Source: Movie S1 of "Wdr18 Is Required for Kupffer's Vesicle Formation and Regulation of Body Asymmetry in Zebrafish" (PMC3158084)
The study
The authors use morpholino knockdown in zebrafish embryos to ask what wdr18, which encodes a WD-repeat protein, does in left-right body asymmetry. They examine Kupffer's vesicle, a ciliated, fluid-filled organ of the early embryo, and the cells that form it.

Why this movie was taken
It is the wild-type control for a test of fluid movement inside Kupffer's vesicle; a companion movie shows a wdr18 morphant. Fluorescent microspheres 0.5 µm across were injected into the vesicle at about the 6-somite stage (the text also says 3- to 6-somite) as tracers of the fluid. The cilia and cells are not labelled. Single greyscale panel, live embryo, fluorescence microscope (Zeiss Axioimager Z1, 20× objective) with a digital camera. The file has 316 frames of 300 by 220 pixels. Frame interval, scale and embryo orientation are not stated, and no clock, scale bar or labels are visible in the frames supplied. The paper does not say what the large saturated area is.

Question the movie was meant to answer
Do beads inside Kupffer's vesicle of a control embryo move, and if so, how?

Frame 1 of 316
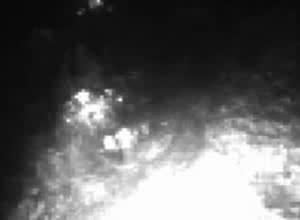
Kupffer's vesicle is a small fluid-filled sac at the tail end of the embryo, built by the dorsal forerunner cells, which join into an epithelium around a lumen, each typically extending one motile cilium into it. In other work on zebrafish, these cilia rotate with a tilt and crowd toward the anterior-dorsal wall, so the fluid circulates counterclockwise in dorsal view. That directional flow leads to weaker dand5 expression on the left, allowing Nodal (southpaw) signalling to spread through the left lateral plate mesoderm. Here, 0.5 µm beads stand in for the unseen fluid: if cilia drive it, free beads should travel along shared, curved paths, whereas Brownian motion alone would only make them jitter.

In this control embryo the vesicle probably already holds its tracer, because beads gather in a ragged cluster with single specks at its edge, beside two compact, saturated clumps. The specks are the likeliest free tracers; the dense clumps may be aggregates or beads stuck to the wall or lodged in tissue, and would report flow poorly. The lumen boundary is not resolved, so which beads lie inside is uncertain. The large saturated area may be yolk or misplaced injectate. One frame cannot show whether the fluid is moving.

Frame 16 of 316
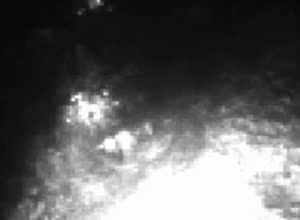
Fluid is probably moving some of the tracer, though so far only locally. Along the cluster's upper edge, the outermost speck shifts inward and slightly downward as it dims, the neighbouring speck edges the same way, and a bright group on the far side thins out and shifts outward, leaving a few small specks. Meanwhile the cluster core, a speck at its lower edge and the two dense clumps hold position, so the embryo is not simply drifting. This supports the earlier guess that the clumps are stuck or aggregated, and suggests the core may be too.

A small point also appears beside one clump by about frame 10, either a bead coming free or one entering focus. The visible changes all fall within the first 13 frames, after which the picture is held, so neither the later stillness nor the pace reports the fluid. The small, consistent shifts hint at transport, yet Brownian motion of weakly held beads is not excluded. The beads trace no shared loop, so the frames do not yet show cilia-driven circulation or its direction.

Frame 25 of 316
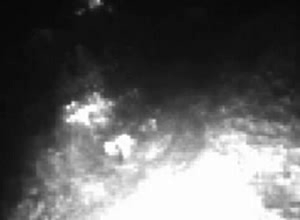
Fluid in Kupffer's vesicle is probably carrying more of the tracer than the earlier frames suggested. The cluster is rearranged by the last frame: specks on its outer edge lie lower, those on its inner edge have vanished or merged, and its core has changed shape. Both dense clumps are displaced and reshaped, the speck beside them is gone, and the small group beyond them sits farther out. The surrounding tissue barely changes, so embryo drift is unlikely.

This weakens my view that the core and clumps are firmly stuck; they may be loose aggregates. All of the change arrives in one step at frame 25, after a run of repeated frames, so the pause and jump belong to the recording, not to the fluid, and flow speed cannot be read here.

The displacements hint at rotation, with beads descending on one side and rising on the opposite side. But single beads cannot be followed across the jump, and focus changes could contribute, so a cilia-driven loop remains a guess.

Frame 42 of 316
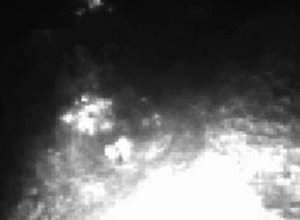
Fluid in this control vesicle is probably circulating, because separate bead groups now shift in one rotational sense. Specks on the cluster's upper edge drift toward its outer side, those on that side shift outward and down, and the lower core moves down and inward. Across a darker gap, the small bead group edges upward while a faint speck above it can be followed rising and curving toward the cluster. Together they suggest a partial counterclockwise turn as viewed.

A shared direction on opposite sides is hard to explain by Brownian motion, and the nearby tissue stays in place, so embryo drift is unlikely too. Rotating cilia on the lining cells are the likely driver, though unlabelled. The cluster's inner edge does not clearly rise, and no bead completes a loop.

The dense clumps barely move, which revives the idea that they are held at the wall or in tissue. With orientation unknown, the turn cannot be assigned to embryonic left or right.

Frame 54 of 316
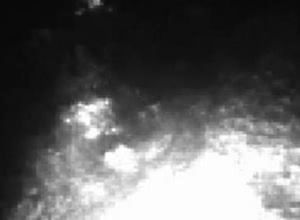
The fluid in this control vesicle is probably still turning in the sense seen earlier, counterclockwise as viewed, and more of the tracer now fits one loop. Beads at the cluster's upper outer edge slip outward and down, its lower core narrows and sinks, and specks at its lower inner corner separate and move across toward the gap. Beyond the gap, the small group climbs while the faint speck above it keeps rising and edging toward the cluster, then nearly fades, probably leaving focus. These gradual, coordinated shifts fit fluid transport, probably cilia-driven, better than Brownian jitter, and the steady tissue argues against embryo drift. No bead is followed around a full circuit.

The two dense clumps merge into one mass: its upper edge drops, the notch between them closes, and its lower part fills out, while its edge toward the cluster hardly moves. This weakens my last suggestion that they are held in place: they may be loose aggregates pushed by flow, although a focus change could also blur them together.

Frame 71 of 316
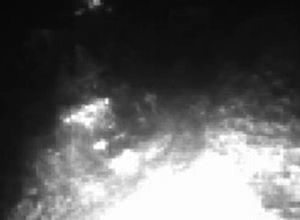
Flow in Kupffer's vesicle now appears to pull the tracer cluster apart: its lower core pinches off as a compact clump that moves down and toward the gap, still in the counterclockwise sense as viewed. The specks ahead of it edge the same way, and beads along the cluster's upper outer edge slip outward and down. Meanwhile a faint speck appears low in the gap and can be followed climbing, while the small group beyond it keeps rising and starts to lean back toward the cluster. Together, they connect the descending and rising sides more directly than before, although no bead completes a circuit.

The clump is probably a bead aggregate carried by cilia-driven fluid, since so large a mass would hardly diffuse in one direction. The merged dense mass shifts slightly in the same direction, supporting some mobility. Specks at the cluster's upper inner corner and outer tip stay almost in place, so some beads are probably stuck to the lining or caught in slow fluid near it.

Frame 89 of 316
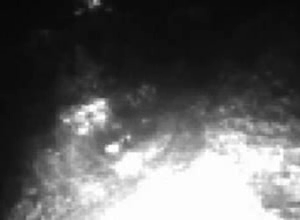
Flow in Kupffer's vesicle is now traced by successive beads on one curved path, which strengthens the case for cilia-driven circulation. The faint speck climbing the gap joins the group at its top, and a second speck follows it up on nearly the same course. That group spreads back toward the cluster, while the detached clump keeps travelling along the lower side toward the gap. All turn counterclockwise as viewed, and steady transport of so large a clump is hard to explain by diffusion. Still, no single bead completes the circuit.

The cluster opens into separate clumps. One at its lower outer edge sinks and then moves inward, while another crosses to the inner side and rises, movement I could not see earlier. The cluster may be a loose aggregate tumbling in the shear, or beads caught in a smaller eddy. Its outer tip stays put, probably stuck to the lining, whereas the dense mass creeps slightly in the flow direction, so it is not rigidly fixed.

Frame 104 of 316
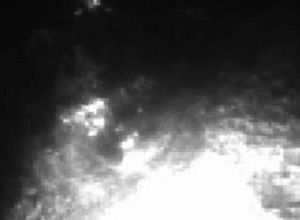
Cilia-driven circulation probably now carries the detached clump around the bottom of its loop: it crosses the gap and begins to rise as its leading speck moves ahead of it. In the same interval the cluster's lower knob slides steadily inward, the faint speck across the gap climbs and leans back toward the cluster, and the dimming group above drifts the same way. Large and small tracers thus still share one counterclockwise turn as viewed, as expected if the fluid itself moves, though no bead is followed all the way round.

A small pair of specks between these streams barely shifts. It probably lies near the slow centre of the vortex, although beads stuck on the lining could look the same. The lower inner edge of the dense mass hardly advances while the clump passes it, so any push from the flow is weak here, although the clump's overlap and saturation hide its upper side. The cluster's inner clump, which I reported rising, now only wobbles up and down, so a separate eddy looks less likely than a rocking, partly anchored aggregate.

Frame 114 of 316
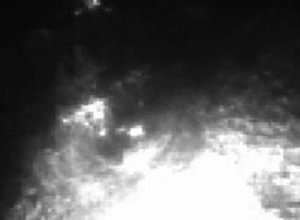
The fluid in Kupffer's vesicle probably now carries the detached clump up the far side of its loop: it rises steadily, leaning away from the cluster, and its leading speck merges into its outline. The cluster's lower knob slides almost straight across toward the gap, inside the deeper arc the clump took, and the faint specks above drift back toward the cluster. The isolated faint speck rises slightly and dims, probably leaving focus. All still fit one counterclockwise turn as viewed, though no bead completes it.

The specks between these streams stay nearly in place, as expected near a vortex centre or for beads stuck to the lining.

The cluster's inner clump climbs steadily and fuses with the upper part, so "only wobbles" was too strong; with the knob moving inward, this favours a partly anchored aggregate turning in the flow or a smaller eddy. The dense mass again stays put as the clump leaves it, so it may be held or sheltered from the flow.

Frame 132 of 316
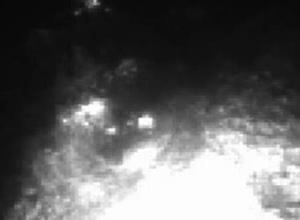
Circulating fluid in Kupffer's vesicle probably now strips a second aggregate from the cluster: the lower knob parts from it and moves steadily into the gap, lengthening slightly along its course. It crosses almost level, on an inner path well above the deep arc the first clump followed, while that clump keeps rising and veers away from the cluster. The faint group near the top climbs and drifts back toward the cluster. Three tracer groups on different sides of the lumen thus still share one counterclockwise turn as viewed, best explained by cilia-driven flow, although no bead completes it.

The isolated faint speck did not simply rise out of focus, as I suggested: a faint point, probably the same one, shifts inward and down until it sits above the clump. It may be turning on a tighter inner path. The specks beside the clump merge with its outline, then reappear on its inner side, so their identity is uncertain. The cluster's outer tip and lower-edge specks stay put, probably attached to the lining, and the dense mass barely moves.

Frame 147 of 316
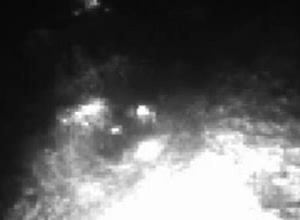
Circulating fluid in Kupffer's vesicle probably now turns the first clump from the rising side of its loop back toward the cluster: it climbs quickly at first, then more slowly while leaning inward. It also tapers, and faint specks trail from its outer lower edge, suggesting a loose aggregate being pulled out by shear or tumbling. A small speck on its inner side rises with it, and a fainter one above drifts toward the cluster before fading. The second aggregate edges a little farther into the gap. The faint group near the top also dims as it leans toward the cluster, probably leaving focus. These movements extend the same counterclockwise turn as viewed, consistent with cilia-driven flow, though no tracer has closed the loop.

The dense mass contracts into an oval and shifts outward and up, along the flow. This weakens my view that it barely moves, although a focus change could contribute. The cluster's outer tip and lower-edge speck remain fixed, probably attached to the lining.

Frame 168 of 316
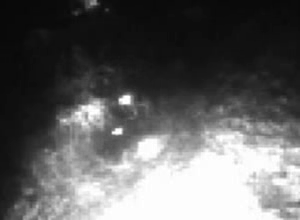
The flow now carries the first clump over the top of its loop. After scarcely advancing at first, it moves steadily toward the cluster while still climbing, and ends just above and inward of the cluster's upper corner. Followed since it broke from the lower core, this aggregate has gone down, across, up and now back, most of a counterclockwise turn as viewed, though the loop is not closed. That is the strongest single-tracer evidence yet for circulation, probably cilia-driven, because diffusion would not steer so large a clump round such an arc.

Its trailing specks stretch into a faint tail and are left behind as the clump becomes compact, so the aggregate is probably shedding loosely bound beads.

The second aggregate brightens but hardly moves. It has stalled near the middle of the first clump's loop, where small specks also lingered earlier, so it may sit near the slow vortex centre, or be snagged. The cluster's bright upper edge fades while its inner lower part fills out, consistent with rocking or a focus change; its outer tip stays fixed.

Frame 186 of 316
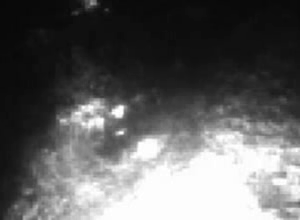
Circulating fluid now turns the first clump into the descending side of its loop. It first drifts toward the cluster, then bends downward and sinks beside the cluster's inner edge, so this one aggregate has now been followed down, across, up, back and down again. That is nearly a full counterclockwise turn as viewed, and it further favours sustained flow, probably cilia-driven, over diffusion. The clump comes down nearer the gap than where it broke away, so its path may spiral inward or shift in depth.

The faint specks it shed climb on the opposite side, and the nearer one later leans back toward the cluster, matching the same rotation. The second aggregate shrinks and edges only slightly away from the cluster, as expected near the slow vortex centre, and snagging remains possible.

The cluster opens around a darker middle while its lower inner corner brightens into a knob, perhaps another aggregate loosening, though it has not detached. Its outer tip and the dense mass hold still.

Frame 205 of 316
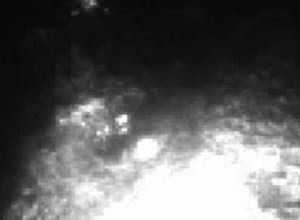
Flow in Kupffer's vesicle probably draws the first clump onto a tighter inner turn. It sinks beside the cluster, then veers back toward the gap and ends almost touching the second aggregate. Its heading has now gone through down, across, up, back, down and across again, a full counterclockwise turn as viewed, but it does not return to its starting place. This supports the inward spiral I suggested, although a change of depth is still possible. The second aggregate only edges up and away from the cluster, so slow fluid near the vortex centre remains likely.

The cluster's lower inner knob slides down and toward the gap, then dims and breaks into small specks, probably because shear pulls apart loosely bound beads; loss of focus could add to the dimming. On the rising side, a faint speck climbs, leans slightly back and smears into a weak arc. These shifts fit cilia-driven circulation, while the cluster's outer tip stays put, probably attached to the lining.

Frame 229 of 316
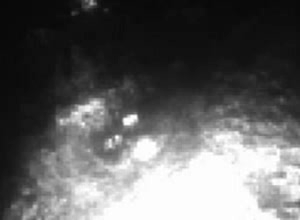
The flow probably brings the first clump and the second aggregate together and turns them as a pair. The smaller lower body closes up against the larger upper one, and the joined mass then swings from upright, through a compact block, to a slanted rod, while its centre edges away from the cluster. The smaller lobe seems to pass from below the larger body round its outer side, which would be a counterclockwise turn as viewed, like the larger loop, though the compact stage hides the exact moment. Two adhering bodies in a cilia-driven vortex would spin this way, though they might be circling one another or only overlapping at different depths. While merged, the first clump can no longer be followed separately.

The specks from the cluster's lower inner knob leave it and glide steadily down and toward the gap, still close together. Their course lies between the level path of the second aggregate and the deeper arc of the first clump. This third departure in the same direction suggests the current persists. The rest of the cluster, including its outer tip, hardly moves, as expected if it is attached to the lining.

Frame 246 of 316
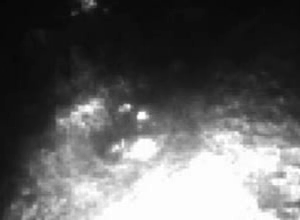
Flow in Kupffer's vesicle probably turns the joined pair further and then carries its two bodies apart. The rod swings upright, stretches and splits into a dimmer upper body, which drifts back toward the cluster, and a brighter lower one, which moves outward and then climbs the rising side. The line between them keeps turning counterclockwise as viewed, the same sense as the larger loop. This weakens my suggestion that they had stuck together: they were more likely loosely held, or circling closely around the slow vortex centre at slightly different depths. The brighter body is probably the first clump, because it is the larger of the two, as the first clump was, and the half-turn of the pair would carry the smaller second aggregate from below it to above.

The small specks from the cluster move on down and toward the dense mass at about their earlier pace. The dense mass spreads toward them, either loosening or changing focus. The cluster still hardly moves, so bulk drift cannot explain the opposite motions of the two bodies, and cilia-driven rotation remains the best reading.

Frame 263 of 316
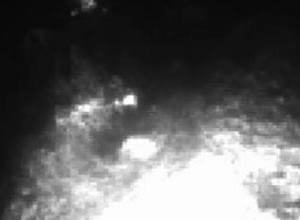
Circulating fluid in Kupffer's vesicle now carries the brighter of the two separated bodies over the top of its path. It rises, then leans steadily back toward the cluster, on almost the same course the first clump took over the top about 100 file frames earlier. If this is the first clump, as seems likely, it has swung back out from the middle and is on its second circuit. That repeat of the counterclockwise turn as viewed suggests sustained, probably cilia-driven flow. The dimmer body breaks into small specks and fades; it moves toward the cluster at first and then hardly advances, so the bright body nearly catches it. It may be shedding beads, leaving focus or sitting in slower fluid.

On the opposite side, the specks that left the cluster move across the gap until they merge with the dense mass's outline, so I cannot tell whether they stick to it or pass over or under it. A faint speck that starts below the bright body drifts outward and up, also fitting the rising flow. The cluster and dense mass stay in place, again arguing against embryo drift.

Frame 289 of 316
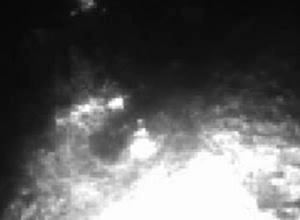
Flow in Kupffer's vesicle probably carries the bright body past the top of its path: it scarcely advances at first, then moves back toward the cluster and begins to sink. It absorbs the last specks of the dimmer body ahead of it and lengthens, so the two have probably met again or overlap at different depths. A faint speck behind it, earlier drifting outward, now climbs back toward it and fades, following the same counterclockwise turn as viewed.

Across the gap, the dense mass draws in on its inner side while a speck emerges at its upper edge, rises outward, and is followed by a small plume. These are probably the beads that left the cluster, having passed over or under the mass to join the rising flow; beads shed from the mass itself could look the same. The rest of the cluster stays put, so local, probably cilia-driven flow remains the best explanation.

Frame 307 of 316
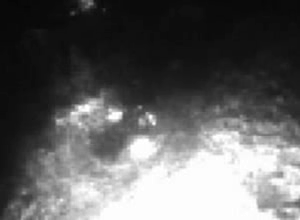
Circulating fluid in Kupffer's vesicle now probably carries tracers down one side of the lumen while lifting others up the opposite side. The bright body becomes compact and sinks beside the cluster's inner edge, quickly at first and then more slowly as it dims and shrinks, repeating the first clump's descent. Across the gap, the plume detaches from the dense mass, rises outward and loosens into several specks behind the leading speck, which climbs steadily.

These simultaneous opposite motions fit the same counterclockwise turn as viewed. With the cluster's outer parts and the dense mass in place, neither embryo drift nor diffusion explains them well, so cilia-driven flow remains the best reading. The plume's loosening suggests shear separating weakly bound beads, though changing depth could contribute.

The dense mass keeps a compact oval outline as the plume leaves, which favours beads passing over or under it; however, saturation could hide modest shedding from the mass itself.

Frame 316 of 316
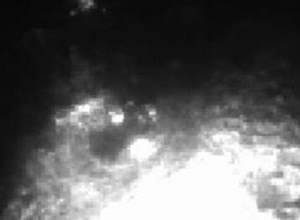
Circulating fluid in Kupffer's vesicle probably still turns beads over the top of the loop as others rise behind them. The leading speck bends back toward the cluster, still climbing slightly as it dims, while the plume below rises and spreads into fainter specks, by shear or by leaving focus. The bright body sinks only a little and edges toward the gap, drawing into a compact lower part with a short tail above. This slight inward veer resembles the start of the first clump's tighter turn, and its earlier dimming does not continue, so that was probably a passing focus change. The cluster's outer parts and the dense mass hold still.

Across the movie, then, tracers in this control vesicle move in a sustained counterclockwise turn as viewed, rather than merely jittering. Cilia are the likely motor, but they are unlabelled, and without orientation, scale or timing the frames give neither embryonic handedness nor flow speed.

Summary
Kupffer's vesicle is a fluid-filled sac whose lining cells typically bear motile cilia. In other zebrafish work, these cilia drive a directional flow, anticlockwise in dorsal view (PMC4980428), that biases dand5 and Nodal signalling to set left-right asymmetry. Here, the injected beads report that fluid. Only frame numbers are available as times.

At frame 1, tracers sit in a ragged cluster beside two dense clumps. By frames 42–54, separate bead groups shift in one counterclockwise sense as viewed. By frame 71, a clump has broken from the cluster; it crosses below, rises across the gap (114–147), returns over the top (168) and descends (186), completing a full turn of heading by 205, though on a tighter path. It then pairs with a second aggregate, and two bodies separate by about 240. The brighter, probably the first clump, repeats the rise and descent (246–307) while other beads climb opposite (289–316).

The tissue drifts slowly in one direction over the whole movie, by about a sixth of the width of the clump's loop, so the opposed bead motions far exceed that shared shift.

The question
Yes, beads in this control embryo move, and they circulate rather than merely jitter. The movie answers this clearly. The first clump, followed through frames 71–205, turns once counterclockwise as viewed. Different beads descend and rise on opposite sides at 104–132 and 289–307, which neither Brownian motion nor embryo drift explains. The net turn keeps this sense throughout, whereas beads in the companion morphant movie show no net turn.

How they are driven is answered only partly. Fluid flow is the best explanation, and cilia are its likely motor, but they are unlabelled. One pass over the top follows the other by about 100 file frames, but many frames are repeated (14–24 are a held picture). With orientation, scale and frame interval also unknown, I cannot give embryonic handedness or speed. The movie alone also says nothing about what wdr18 does.

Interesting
1. Some tracers stop while others circulate. The cluster's outer tip keeps its place relative to tissue, and the dense mass shifts by stages until about frame 147, then stays. They may stick to the lining or lie in slow fluid beside it. Moderate confidence; a membrane label with optical sectioning, and coated versus passivated beads, would tell.

2. The clump's path tightens, and two bodies turn around each other near the middle (205–240), where the second aggregate had stalled. The brighter body then swings back out to nearly the first clump's course over the top (253–271), so a steady inward spiral is unlikely. A slow vortex core, depth-wise flow or mere overlap in projection could each explain this. Low to moderate confidence; fast three-dimensional tracking of sparse single beads would test it.

3. The cluster sheds three groups from its lower side (by 71, 132 and 217), all toward the gap but on different courses: the first takes a deep arc, the second a level inner path, the third runs between. Local shear may be strong there, perhaps from uneven cilia, or the aggregate may simply be weak at that corner. Low confidence; mapping flow against labelled cilia, and repeating with cilia immobilised, would separate these.

